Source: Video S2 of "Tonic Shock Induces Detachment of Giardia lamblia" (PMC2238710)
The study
The authors use a closed, temperature-controlled (37C) flow chamber to test how rapid changes in the osmolality, tonicity and pH of the medium affect the attachment of Giardia lamblia trophozoites (strain WBC6) to glass and to monolayers of human intestinal epithelial cells.

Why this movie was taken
Most of the experiments count cells at low magnification (20X); this one gives a close view of individual trophozoites and their flagella. The cells start attached to glass and are exposed to growth medium made hypotonic by dilution, 196 mOsm/kg below normal growth medium. Images were acquired continuously during the media exchange. Single panel, 100X phase contrast, greyscale, no fluorescent marker. The movie is said to play in real time; the frame interval, the moment the test medium arrives and the flow direction are not given, and there is no scale bar or clock.

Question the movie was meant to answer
How do attached trophozoites behave when the medium becomes hypotonic, including their attachment, cell shape and flagellar beating?

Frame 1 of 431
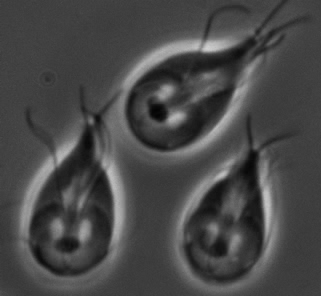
Three Giardia trophozoites lie with their broad anterior ends and tapered tails in the pear shape typical of this stage. The background says they start attached to glass, and the rounded contour in each anterior half fits the ventral disc, a microtubule-based cup that grips the surface. The paired pale ovals are probably the two nuclei. The dark spot between and just ahead of them may be material at the disc's central bare area, and the pale streaks running tailward probably lie along the axonemes and ventral groove.

Each cell has eight flagella in four pairs. Several are resolved here: slender ones leave the flanks of two cells, probably posteriolateral, and others cluster at the tails, probably caudal and ventral. How disc mechanics and ventral flagellar beating share the work of attachment has been debated.

Dilute medium should draw water into these wall-less cells. In other work, Giardia recovers volume by releasing potassium and amino acids such as alanine. The experiment asks whether the disc's grip and the flagella withstand that challenge.

For now the outlines are smooth and the tails narrow, with no obvious swelling. Faint, smeared flagella beside the right-hand cell suggest beating, but one frame cannot establish motion, or whether dilute medium has arrived.

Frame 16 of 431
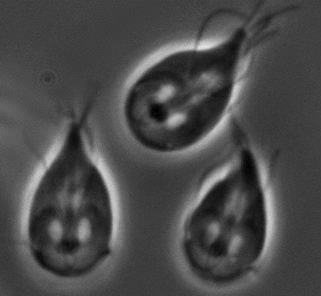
All three trophozoites hold on by their anterior halves while the tail, most clearly in the left-hand cell, moves freely. Its tail swings to one side, bends sharply, reverses and ends nearly straight, while its nuclei and rounded front barely shift. This suggests the disc still anchors the cell as the posterior body flexes. The right-hand cell's tail also curves, and the upper cell's changes angle slightly.

In other work, tail flexion is linked to the caudal axonemes, which run through the cytoplasm with associated microtubules, so these probably drive the bending. Flow could push the tails, but the left-hand cell's reversals suggest an active component.

Flagella change position along the flanks and around the tails, supporting the earlier suggestion of beating. Several later blur, through faster movement or tails lifting out of focus; beat rate cannot be judged from these frames.

Body widths are essentially unchanged, so there is no evidence yet of swelling, nor that dilute medium has arrived.

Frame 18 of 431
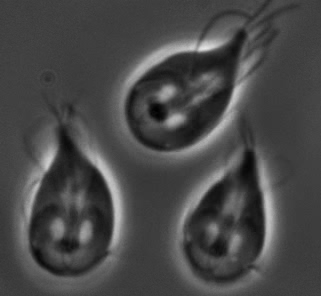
The discs keep their grip while the posterior ends stay mobile. The left-hand cell bends its tail to the opposite side from the splayed flagella seen a moment ago, while its nuclei and rounded front shift only slightly, perhaps in recoil from the bend. The right-hand cell's tail straightens a little, bringing two slender flagella, probably the caudal pair, into view at its tip. Because the two tails change differently and the upper cell's hardly moves, active bending by each cell fits better than a uniform push from flow.

The upper cell's flagella also act unequally: those beside the tail rearrange into curved, nearly parallel strands, while the long arched one barely changes.

A defocused body, probably a loose cell above the glass, crosses from the left-hand cell's side to the right-hand tail and is gone a frame later, briefly paling that tail; the paling is optical, not swelling. It covers close to a body length in one frame, so it is more likely carried by flow than swimming. Flow therefore seems to be running already, but this does not show that dilute medium has arrived. Body widths remain essentially unchanged.

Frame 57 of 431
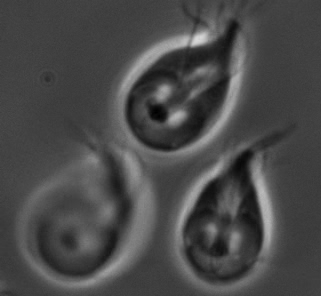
The left-hand cell lets go of the glass from the rear of its disc forward. It thrashes its tail first, bending it hard to one side, swinging to the other, straightening and bending hard again. With each hard bend its nuclei and disc region skew, then realign, so tail force reaches the still-anchored front. At the end of the second hard bend, the flank inside the bend and the back of the disc blur first, while the anterior rim stays sharp a frame longer; the whole cell then blurs while its neighbours stay sharp, so it is lifting rather than drifting out of focus.

This order fits other work, in which the disc seal opens at its posterior lip before a trophozoite detaches (PMC3150270). Tail bending probably helped pry up that edge. Osmotic stress could have weakened the grip or provoked the thrashing, but spontaneous release is also possible, since the arrival of dilute medium is still unknown. The cell stays near its site, so it has not been swept away. Its rounder, larger outline is defocused and cannot be read as swelling.

The other two cells keep their discs in place and their body widths nearly unchanged, while their flagella and tails keep moving. Release is so far limited to one cell.

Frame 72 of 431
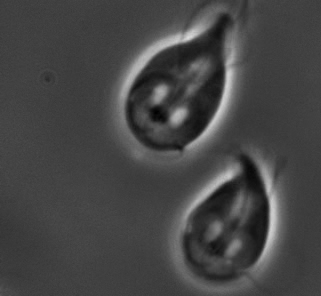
The left-hand trophozoite completes its detachment. Still blurred at its attachment site, it rolls as it leaves, passes between its two neighbours and disappears beyond the right-hand cell within three frames. The defocused body there is almost certainly this same cell, because the positions join up frame by frame as the site empties. It travels close to a body length per frame, in the same direction as the earlier loose body, so once the disc's grip fails flow probably sweeps it away.

The two remaining cells hold their sites but react as it goes by. The right-hand cell's tail flips from trailing downstream to lean toward the upper cell, while its nuclei turn about 20 degrees the opposite way, as recoil from a bend would produce. The passing body may have brushed it or provoked the flexion. The upper cell turns less and shifts its tail slightly, and a small point appears on its anterior margin, perhaps the flange or an emerging anterior flagellum. Neither disc is dislodged.

Sharper nuclei in both cells partly reflect a shared focus change. Body widths give no clear sign of swelling, so osmotic stress remains unproven as the cause of release.

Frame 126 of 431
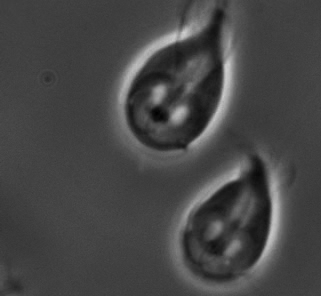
The right-hand trophozoite goes through several bouts of tail flexion without losing its grip. Its tail leans toward its neighbour, bends hard to the far side, straightens, leans back and then bends hard away again, holding that bend with the flagella streaming along before returning close to its starting posture. The tail also blurs and foreshortens at times, with a pale patch at its base, so the posterior probably lifts out of the focal plane and the bending is dorsoventral as well as lateral.

The nuclei rock through roughly 25 degrees with these swings and realign, while the rounded front stays in place. Tail force therefore reaches the anchored region without breaking the disc's hold. This weakens the earlier idea that thrashing alone pried the left-hand cell loose; its disc may already have been weaker.

During the long bend a loose, defocused cell sweeps past both neighbours, in the same direction as the earlier loose bodies and the released cell, and dislodges neither. This repeated direction indicates steady flow from the vacated site past the right-hand cell.

The upper cell's tail shifts only slightly, but its flagella keep changing from arcs to straighter strands, consistent with continued beating. Both bodies keep nearly the same width, so swelling is still not evident, and the arrival of dilute medium remains unknown.

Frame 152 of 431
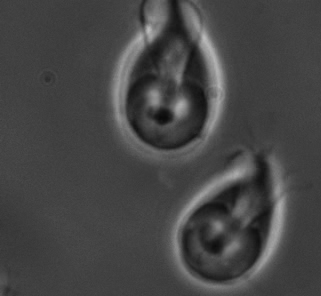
The upper trophozoite swivels on its attachment site without letting go. It first bends its tail toward its neighbour's side, with flagella looping around the tip, then swings it back. As the tail returns, the nuclei, axoneme streaks and small marginal point turn in the same direction, while the rounded front stays in place. The disc's posterior notch also seems to turn, so this is probably rotation of the whole cell rather than tail bending alone.

A disc that can pivot in place suggests grip without rigid bonding, as expected if suction or fluid forces contribute. Tail and flagellar forces probably supply the torque, though flow could help.

The lower cell keeps its disc and tail nearly in place while its flagella change position around the tail and flank, consistent with continued beating. Both disc rims become clearer as the nuclei soften, probably a focus shift toward the glass. Neither body broadens; the upper one looks slimmer, probably partly from focus, so visible swelling is still lacking.

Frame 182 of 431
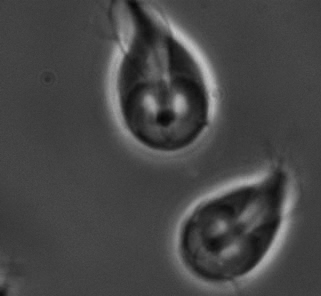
Both remaining trophozoites pivot while their discs keep hold of the glass. The upper cell mostly holds its orientation, then turns quickly late in the interval: its nuclei go from tilted to level, while the axoneme streaks, disc notch and marginal point rotate with the tail. The disc's centre stays nearly fixed, which strengthens the earlier reading of whole-cell rotation.

The lower cell's tail swings away from its neighbour at about the same time. Its nuclear pair turns the same way, so this is probably partial rotation plus bending. Because the cells turn in opposite senses, a uniform push from flow is a poor sole explanation; uneven tail and flagellar forces probably supply the torque. The discs seem to resist detachment better than twisting.

Before turning, the lower cell's flank flagella repeatedly change their arcs, consistent with continued beating. The upper body looks broader than before, but its width also varies with focus, so swelling remains unproven.

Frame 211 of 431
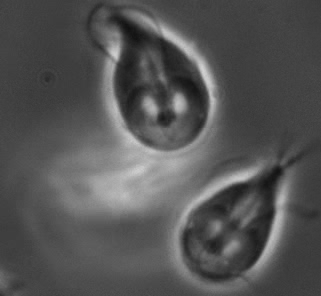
The upper cell rocks on its anchored disc as its tail flexes. Its tip curls sideways, straightens, then curls harder with its flagella thrown to that side. As the tail straightens the nuclei swing back by about 20 degrees, and as it curls again they turn about 25 degrees the other way, while the disc's centre stays in place. Tail force is therefore converted into rotation of the front rather than displacement, and the repeated reversals favour active, probably caudal-axoneme-driven bending.

The lower cell turns back by roughly 15 degrees late in the interval. One flank flagellum changes its arc and two flagella, probably caudal, splay from the tip by the end, consistent with continued beating.

Faint loose bodies drift past, and a large defocused one, probably a trophozoite above the glass, lies between the two cells at the end without dislodging either. Its source is unknown, so it is not evidence of new detachment. The upper body looks broader behind the disc, but both disc rims soften together, so a focus shift could explain this; swelling remains possible but unproven.

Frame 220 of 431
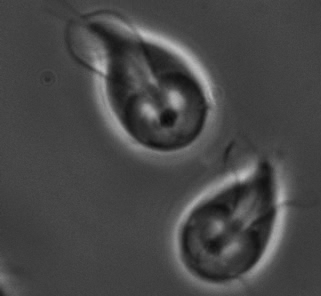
The upper trophozoite pivots while its disc keeps hold. Its nuclei and axoneme streaks tilt further, in step with the tail, while the disc's centre and central dark spot barely move, extending the earlier picture of a grip that permits rotation.

Its tail tip partly straightens and curls again. Meanwhile a flank flagellum opens from a loop into an outstretched strand, then closes back into a loop, consistent with a beat stroke that could contribute torque. Beat rate remains unknown.

The lower cell bends its tail toward its neighbour early and holds it there, while its flank flagella keep changing arc and its nuclei stay nearly fixed. A dark streak becomes visible from its midline to the flank where a flagellum leaves, probably the posteriolateral axoneme's cytoplasmic stretch.

The loose cell is gone almost at once, leaving both neighbours attached. Disc rims sharpen and the upper body no longer looks broadened, so the earlier hint of swelling was probably focus.

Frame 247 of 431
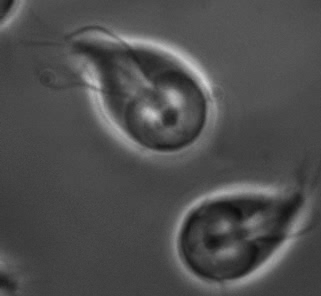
Both trophozoites swivel on discs that stay in place, so their grip still resists release better than twisting. The lower cell turns about 25 degrees early, swinging its tail away from its neighbour, then largely holds the new angle. Its nuclei, disc notch and anterior marginal point turn together, showing whole-cell rotation rather than tail bending alone. The dark streak to its flank turns too and often lines up with the emerging flagellum, supporting its reading as an axoneme within the cytoplasm.

The upper cell uncurls its tail, blurs it through a swing, then bends it back. Its nuclei become more level and tilt again, so this pivot reverses. A loose body crosses during the interval in the same direction as before, marking the flow. The lower tail turns downstream, where flow could help it, but the upper tail ends pointing upstream, so that turn must be driven by the cell's own tail and flagella. Flank flagella on both cells still change arc, consistent with continued beating.

A tail-like tip repeatedly enters beside them, probably another attached cell flexing, and part of a further cell appears by the end. The upper body's width varies with posture and focus; neither cell shows sustained swelling.

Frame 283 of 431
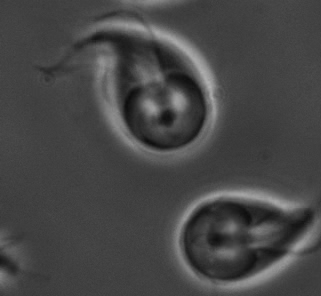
Another trophozoite travels slowly past the two attached cells, probably skimming on or very near the glass. It enters from upstream and crosses beside the upper cell's tail over some thirty frames, with its margin fairly sharp, whereas the defocused passers-by cross the view in two or three. It moves with the flow but far more slowly, as expected for a cell dragging along the surface. In other work, trophozoites skim the surface, touching first with the front flange, before the disc seals (PMC3150270). Whether this one recently detached is unknown.

The upper cell holds its angle until the passing cell meets its tail, then pivots about 25 degrees at once, its nuclei becoming nearly level as the disc notch and axoneme streaks turn with them. Its tail arches with the flagella trailing from the tip. The disc's centre barely moves, so its grip again permits twisting. The timing suggests that contact nudged or provoked the turn, though the cell's own tail force could still have driven it.

The lower cell turns earlier and more gradually, swinging its tail further from its neighbour. Flank flagella still change arc, consistent with continued beating. Both discs keep their size, and neither body shows clear swelling.

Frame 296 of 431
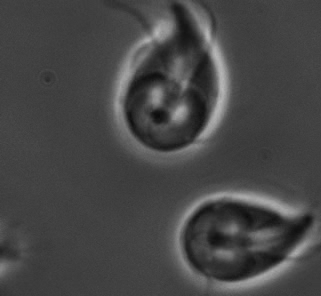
The upper trophozoite rocks on its anchored disc, then twists quickly. Its tail swings away from the extreme bend, partly returns and swings out again while the nuclei tilt only modestly. Late in the interval the nuclei, axoneme streaks and disc notch turn together by roughly 35 degrees in about five frames, ending with the tail nearly straight. The disc's centre barely moves and its diameter holds, so the grip again permits rotation. This late turn occurs after the passing cell has gone, so no nudge is needed. Tail and flagellar forces remain likely drivers, but the tail is turning away from its upstream-pointing posture, so flow could have helped.

A flagellum beside its tail, probably posteriolateral, repeatedly extends and lifts, consistent with continued beating that could add torque.

The lower cell keeps its angle while its tail tip and flagella shift. The back of its disc looks less distinct by the end while its neighbour's stays clearer, perhaps a slight tilt or a focus difference; it is not evidence of release. The tail at the edge keeps flexing, supporting another attached cell there. Neither full body shows clear swelling.

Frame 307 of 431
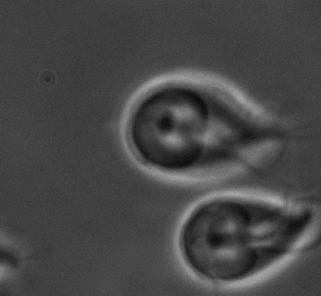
The upper trophozoite's grip now falters: its disc slips across the glass instead of only pivoting in place. It first turns gradually about a nearly fixed centre, and its front edges upstream. The whole cell then blurs while its neighbour stays sharp, swings rapidly toward that neighbour and slightly downstream, and regains a clear disc rim about a quarter of a disc diameter from its old site, having turned about 80 degrees in all. A brief lift or loss of seal, followed by renewed close contact, probably explains this, though firm reattachment is not yet shown.

The tail remains blurred, probably raised off the glass, with slender flagella trailing from it and one apparently looped beside it. Both tails now point downstream, the way loose cells have been carried, so flow probably swung the loosened cell like a weathervane, adding to flagellar torque. Osmotic weakening of the disc is possible but unproven.

The lower cell stays put, its flagella shifting; its disc's rear edge is clearer again, so the earlier softening was no lasting tilt. Neither disc enlarges, and swelling is still not evident.

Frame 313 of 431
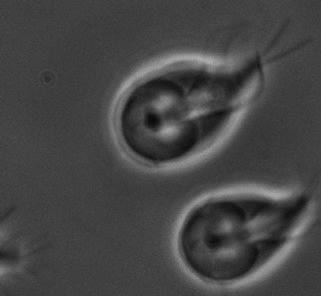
The upper trophozoite skims a short way and then regains its grip. Its disc first glides head-first by roughly a sixth of its diameter as the cell rotates, away from its neighbour at the tail end. The disc's centre then almost stops while the tail keeps swinging the same way. The nuclei turn little in this second phase, so it is mostly tail bending against a re-anchored front, which supports the earlier reading of brief loss of seal and renewed contact.

The glide is upstream, against the direction in which loose cells drift, and it starts with the tail trailing downstream. Flow would have carried the cell tail-first, so flagellar propulsion near the surface is the best explanation.

The tail sharpens, probably settling back toward the glass, and two splayed flagella at its tip are probably the caudal pair. The dark streak running to its flank matches the posteriolateral axoneme seen earlier in its neighbour.

The lower cell stays anchored, its tail bending slightly. Disc size is steady and neither body clearly swells, so slipping occurs without visible rounding or loss of motility.

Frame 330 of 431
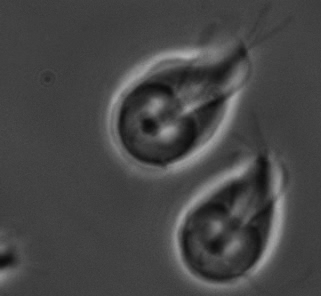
The upper trophozoite's renewed grip holds. Its disc stays nearly in place through most of the interval, then the cell pivots slightly late on, with the nuclei, marginal point and tail turning together and the disc's centre shifting only a little. This strengthens the earlier reading of re-anchoring: its slip was transient and did not lead to release.

The lower cell makes the larger turn, nearly 40 degrees, quickly at first and then more slowly before settling. Its tail swings toward its neighbour while the nuclei, disc notch and flank axoneme turn with it, so this is again mainly whole-cell rotation on a held disc.

Both cells turn in the same sense, but both tails swing away from the downstream direction and at different times, so flow would resist these turns rather than drive them. Uneven flagellar and tail forces probably supply the torque, and the lower cell's approaching flagella might have nudged its neighbour, though no contact is resolved. The upper cell's caudal flagella keep changing their spread. Neither body broadens clearly, so swelling is still not evident.

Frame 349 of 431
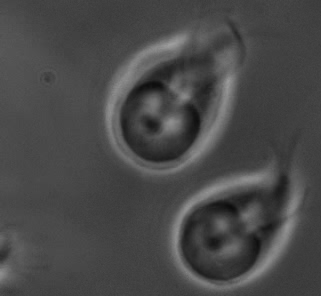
Both trophozoites keep their discs planted while their posterior ends turn in opposite senses. The lower cell turns gradually late in the interval, swinging its tail away from its neighbour, and its nuclei and disc notch turn with it by about 20 degrees. The upper cell barely turns until the end, then its tail swings quickly the other way as its nuclei become more level. Only the lower tail is moving downstream; the upper one swings across the flow, so each cell's own flagella and tail must supply at least part of the torque.

The upper tail blurs during this turn while its disc rim stays sharp, so the posterior has probably lifted off the glass, a dorsoventral flexion that leaves the front anchored.

The lower cell's posteriolateral flagellum alternates between a hooked and an outstretched shape, consistent with continued beating, although its rate cannot be read.

Clearer rims, softer nuclei and wider halos in both cells suggest a focus shift toward the glass, so the slightly fuller outlines are not evidence of swelling. Neither disc enlarges.

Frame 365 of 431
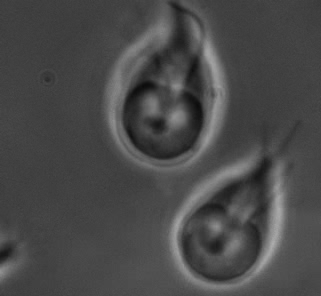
Both trophozoites pivot on held discs, this time in the same rotational sense. The upper cell's tail swings away from its neighbour throughout, fastest early, and its nuclei and disc notch turn less than the tail, so this combines rotation with tail bending. The lower cell's tail moves toward its neighbour at about the same moment, with its nuclei, notch and flank axoneme following, then recoils slightly before settling while the upper cell continues. Although the turns start almost together, both take the tails away from the downstream direction, so flow is not driving them; each cell's own tail and flagella probably are.

The upper tail sharpens as it swings, probably settling back toward the glass and ending the dorsoventral flexion inferred before. Flagella loop around both sides of its tip, then the loop nearest the outer side fades, consistent with continued beating or movement out of focus.

Both discs stay centred and keep their diameter, so the upper cell's re-established grip still holds. Neither body shows sustained broadening; swelling remains undetected.

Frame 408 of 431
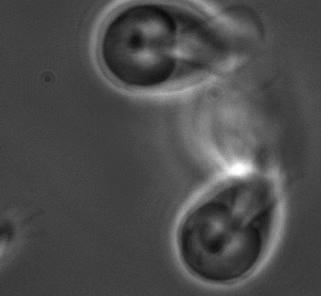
The upper trophozoite breaks free from the glass, then appears to reattach nearby. It first keeps its site while its tail-tip flagella shift, then pivots about 40 degrees on a nearly fixed disc, its tail turning downstream. The whole cell next blurs while its neighbour stays sharp, so it has lifted. It moves sideways and slightly backward, then partly head-first, and its disc rim sharpens about one diameter from the old site. This larger excursion shows that its earlier regrip was not lasting, though the disc can still make close contact again.

The backward drift is downstream, the way loose cells travel, so flow probably carried the lifted cell, while the head-first return upstream needs flagellar propulsion. Its blurred tail is probably raised. The lower cell's tail tip and flagella lie close against its flank before and during the lift, so a push from the neighbour could have helped; osmotic weakening of the grip is also possible but unproven.

The lower cell swings its tail toward its neighbour early, then mostly holds on its fixed disc. By the end a defocused body, probably a loose trophozoite, lies over its tail; the overlap and the hidden or raised tip make the cell look shorter and rounder. Neither disc enlarges, so swelling is still not shown.

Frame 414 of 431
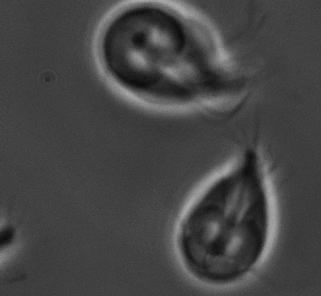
The upper trophozoite's new grip holds while the cell twists. Its disc stays almost centred as the tail sharpens, probably settling toward the glass, and swings at first a little away from its neighbour. Late in the interval it reverses: tail, nuclei and disc notch turn quickly toward the neighbour, by about 40 degrees within a few frames, so close contact again permits rotation. A hooked flagellum beside the tail keeps its loop for several frames before trailing, while others blur behind the tip, consistent with continued beating.

The loose body leaves almost at once, carried downstream. The lower cell's narrow tail and splayed, probably caudal, flagella reappear, confirming that its rounder look came from overlap or a raised tip, not swelling. This cell then turns modestly on its disc, in the opposite sense to its neighbour, again favouring cell-generated torque over shared flow.

Fine lines now visible across the front of its disc may be the crossing anterior flagella or axonemes. Its rim softens as its nuclei sharpen, probably a focus change rather than release.

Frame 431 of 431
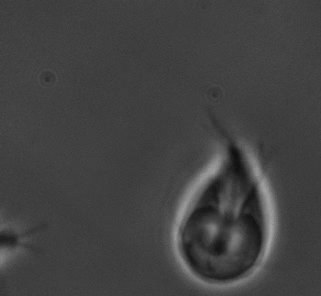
The upper trophozoite loses its grip for good, at least within this view. Continuing its late turn, it swings further, blurs while its neighbour stays sharp, and brings its tail tip and flagella against the neighbour's. It then appears as a strongly defocused body farther off the glass, drifts tail-first downstream and is gone a few frames later. The grip described in the last note was therefore brief. Repeated slipping and regripping before loss suggests a disc seal that failed intermittently, and this time flow rather than swimming probably carried the cell away.

The lower cell stays anchored, even as a faint, defocused streak, probably a loose cell, sweeps above it. Late on, its tail swings toward the vacated side as its nuclei and disc notch turn with it, and its caudal flagella change their spread. The edge cell's flagella also keep moving.

Two of the three original cells have now left, at different times, without visible swelling or loss of motility beforehand. Hypotonic weakening of attachment is plausible, but without the medium's arrival time or a control, this movie cannot separate it from spontaneous release or flow.

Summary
Giardia trophozoites grip glass with the ventral disc, a microtubule-based cup, while the tail and eight flagella stay free to move. Throughout the movie the tails flex, probably driven by the caudal axonemes, and the flagella keep changing shape, consistent with beating. The discs largely resist this force but allow whole-cell pivoting, clearest from frame 126 onward and sometimes in opposite senses in the two neighbours.

Grip fails in two of the three original cells. The left-hand cell thrashes, lifts from the back of its disc forward by frame 57 and is swept between its neighbours by frame 62. The upper cell pivots for a long period, slips and regrips (frames 296–313), lifts and makes contact about one disc diameter away (365–408), then leaves after frame 414. The lower cell remains attached at frame 431. Loose cells cross close to a body length per frame, always in one direction from frame 17 on, so flow runs throughout; one cell skims past much more slowly near the glass (246–283). Frame numbers stand in for time, as the interval is unknown.

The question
The movie answers this partly. Attachment is lost in two of three cells (frames 57–62 and 414–422), one after slipping and regripping, while the third holds to the end. Cell shape stays pear-like: the lower cell's projected area rises by no more than about 2% and disc diameter is steady. Its greatest width rose by about 7% mid-movie and fell back with area unchanged, so posture or focus explains it. Growth medium in the paper's other movie is labelled 320 mOsm/kg; a 196 mOsm/kg drop would more than double the volume of a perfect osmometer that did not recover. So the dilute medium may not have arrived, the cells may have regulated their volume, or they thickened unseen. Flagella and tails stay active throughout, but beat rate and waveform cannot be measured here. Hypotonic weakening of grip is plausible, yet without the medium's arrival time or an isotonic control, spontaneous release, flow and contact with neighbours remain possible causes.

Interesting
1. Discs permit rotation while resisting displacement. The upper cell turned through about 100 degrees between frames 1 and 277, until its tail pointed upstream, then back to its first angle by 300 with its disc still at the same site. Flow cannot have driven the upstream turn, so the cell's own tail and flagella probably did. A suction-like seal rather than fixed adhesion would allow this; in other work attachment persists with severely impaired flagellar beating (PMC3150270). Pivoting is clear; the mechanism is a guess. Test: track disc angle and position under controlled flow, with interference reflection imaging of the contact zone.

2. The upper cell slips and regrips before leaving (frames 296–313, 365–431). When loosened it drifts downstream, then returns head-first upstream, so its flagella probably help it recover its hold. I am fairly sure of the sequence, but this is one cell, and its neighbour's tail touched or nearly touched it before the later lift. Test: image seal contact during isotonic and hypotonic exchanges, and compare regrip rates.

3. Hard tail bends skew the left-hand cell before release (frames 18–57), and its disc lifts from the rear and the inner side of the bend, yet similar bending leaves its neighbour attached (72–126). Tail force may dislodge only weakened discs; other work did not see the tail flex toward the surface before detachment but left lateral and dorsal flexion untested (PMC3150270). I am moderately sure of the contrast and unsure of the cause. Test: reduce tail flexion genetically, and measure detachment against bending force and seal state.

